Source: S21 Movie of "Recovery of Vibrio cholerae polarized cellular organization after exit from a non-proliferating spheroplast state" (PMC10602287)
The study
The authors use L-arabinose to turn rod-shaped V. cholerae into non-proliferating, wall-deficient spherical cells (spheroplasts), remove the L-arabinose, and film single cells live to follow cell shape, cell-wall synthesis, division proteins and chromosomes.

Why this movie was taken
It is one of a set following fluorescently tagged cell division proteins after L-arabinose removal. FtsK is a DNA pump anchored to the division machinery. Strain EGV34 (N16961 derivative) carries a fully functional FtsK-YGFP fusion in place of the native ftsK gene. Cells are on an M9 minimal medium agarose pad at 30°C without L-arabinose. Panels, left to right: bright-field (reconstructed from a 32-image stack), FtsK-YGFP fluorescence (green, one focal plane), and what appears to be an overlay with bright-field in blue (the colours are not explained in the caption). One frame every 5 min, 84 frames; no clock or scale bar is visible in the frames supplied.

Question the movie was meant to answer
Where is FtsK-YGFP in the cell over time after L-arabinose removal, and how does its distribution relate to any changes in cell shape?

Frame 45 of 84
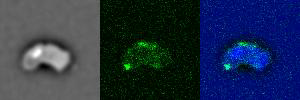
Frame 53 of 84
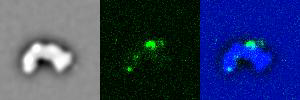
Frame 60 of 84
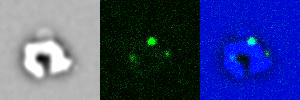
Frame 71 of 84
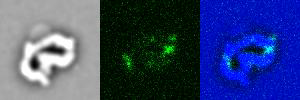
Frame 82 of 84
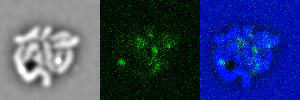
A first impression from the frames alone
The brightest, longest-lived FtsK focus makes no septum, while a later band beside it divides quickly. Seen: the compact focus on the outer bend persists from about frame 47 to about frame 70 with no cut at its position. A band across the adjacent limb appears at frames 67-69 and a septum follows, with a split by about frame 75. The old focus dims as the band strengthens. Inference: there may be two FtsK states, a stalled one-sided cluster and a productive full ring, possibly competing for a shared pool. The limb may only become narrow enough for a closed ring after refolding. FtsK abundance alone does not predict division.

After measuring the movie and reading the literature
Bright FtsK spot marks vesicle exit, not division
In one recovering cholera cell (the only FtsK cell filmed here), a bright spot of the division protein FtsK sat on the outer edge where a vesicle later appeared and was never cut, whereas a band of FtsK across a nearby narrow limb was followed by a split; the original paper already describes the first spot as a vesicle-exit site.

Everything here rests on one cell in one movie, and the decisive tests (FtsZ imaged with FtsK, three-dimensional stacks, photoconversion) cannot be run on it.

FtsK is a DNA pump that normally gathers where a bacterium is about to divide. The first reader saw a bright FtsK spot on the outer bend that was never cut, while a neighbouring band was followed by division.

That contrast is real. The spot is compact from frame 47 to 69 with no visible cut, and lies on the outer edge of the limb in 10 of 10 sampled frames. The band spans a narrower limb in 6 of 6. The body is a single object in frames 64 to 74 and three at frame 75, with a gap at the band.

The superlatives are not secure. Clipped pixels prevent ranking brightness. A dimmer uncut focus on the left limb is shorter-lived at a high threshold, but at a low one lasts 27 frames to the end of the movie. Forty minutes from band to split is not fast beside 16-24 minutes inferred for growing cells.

The reader missed a vesicle that appears at frames 55-56, within 3 pixels of the spot's horizontal position. The source paper arrows this spot in this cell and says FtsK accumulates where periplasmic vesicles are extruded. An uncut spot is therefore already reported. The paper says this is independent of FtsZ, but its FtsZ and FtsI panels are other cells, so a stalled divisome remains possible. In the FtsZ movie a one-sided focus was followed by a septum, so one-sidedness alone does not exclude it.

Two measurements fit the vesicle account poorly. The spot is compact 45 minutes before the vesicle is clear, and from frame 66 it moves with the cell, to 33 pixels from the vesicle at frame 70. The left-limb focus is also uncut with no vesicle seen.

From frame 66 to 70 the spot fades as the band rises, also in an annulus that reduces clipping (132 to 40 against 43 to 138). Total cell signal rises meanwhile and a third focus later appears, so a fixed shared pool is not shown; refolding out of the focal plane may contribute. The sequence resembles walled V. cholerae, where FtsK stays at the new pole until about 75% of the cycle and reaches mid-cell after 70%. That resemblance is my inference.

What is left as new is small: the lead, the drift from the vesicle and the fade, each seen once.

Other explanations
1. Stalled or partial divisome on a limb too wide to close (about 17%). For: one-sided; limb 10-20 px at the focus, 4.5-6 px at the band. The S19 FtsZ focus also begins one-sided and a septum follows, so a one-sided start is compatible with a divisome. Against: the vesicle arises at the spot; the uncut left focus is on a narrow limb. Needs FtsZ co-imaging; not excluded.
2. Competition for a limited FtsK pool (about 20% as a contributor, not exclusive). For: matched fall and rise. Against: total cell green rises from about 41k (66) to 51k (70) and 63k (73); the band fades from 71 while a third focus rises. Needs photoconversion.
3. Loss of focus when the cell refolds (about 30% as a contributor). For: single plane, abrupt movement. Against: the fall is spread over frames 66-70, after the main swing. Needs z-stacks.
4. Inert aggregate (about 8%). For: compact, persistent. Against: forms from a patch, disperses, fusion called fully functional.
5. Complete constricting ring (about 3%). Against: off-centre in 10 of 10 frames, no cut; 3D imaging is lacking.

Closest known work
PMC10602287 (source, opened): same focus, same cell, read as vesicle extrusion. Left over: timing, drift and handover.
PMC5353653 (opened by passages; nearest outside paper): V. cholerae FtsK-YGFP stays at the new pole until about 75% of the cycle, mid-cell signal after 70%, and forms bands in cephalexin filaments whose constriction is blocked. Same: a non-septal FtsK focus overlapping the next band; FtsK present without division. Differs: walled rods, a pole rather than an outer bend with a vesicle. Left as new: one instance in a recovering spheroplast.
PMC11975371 (opened by passages): Chlamydia FtsK foci at the mother-cell base, proposed nascent divisomes. Differs: no FtsZ; there foci are thought to precede division, here none follows.
PMC4423119 (abstract only): SpoIIIE and membrane fission in sporulation; background only.

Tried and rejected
Gaussian fits to unsaturated pixels: unstable before frame 56, not used for ranking. Spot tracking: low threshold joined unrelated maxima; replaced by fixed-site threshold counts, which weakened my first claim that 'longest-lived' is plainly wrong. Local bright-field maximum as a furrow test: uninformative, saturated and identical at both sites; the component count was used instead. Distance-transform width: search disc includes the corner, so it did not separate the sites; line profiles did, but depend on threshold. Vesicle test by arc excess: 53 against a spread of 20 at frame 56, and below 2 spreads from 59 as the vesicle leaves the arc; it dates onset only.

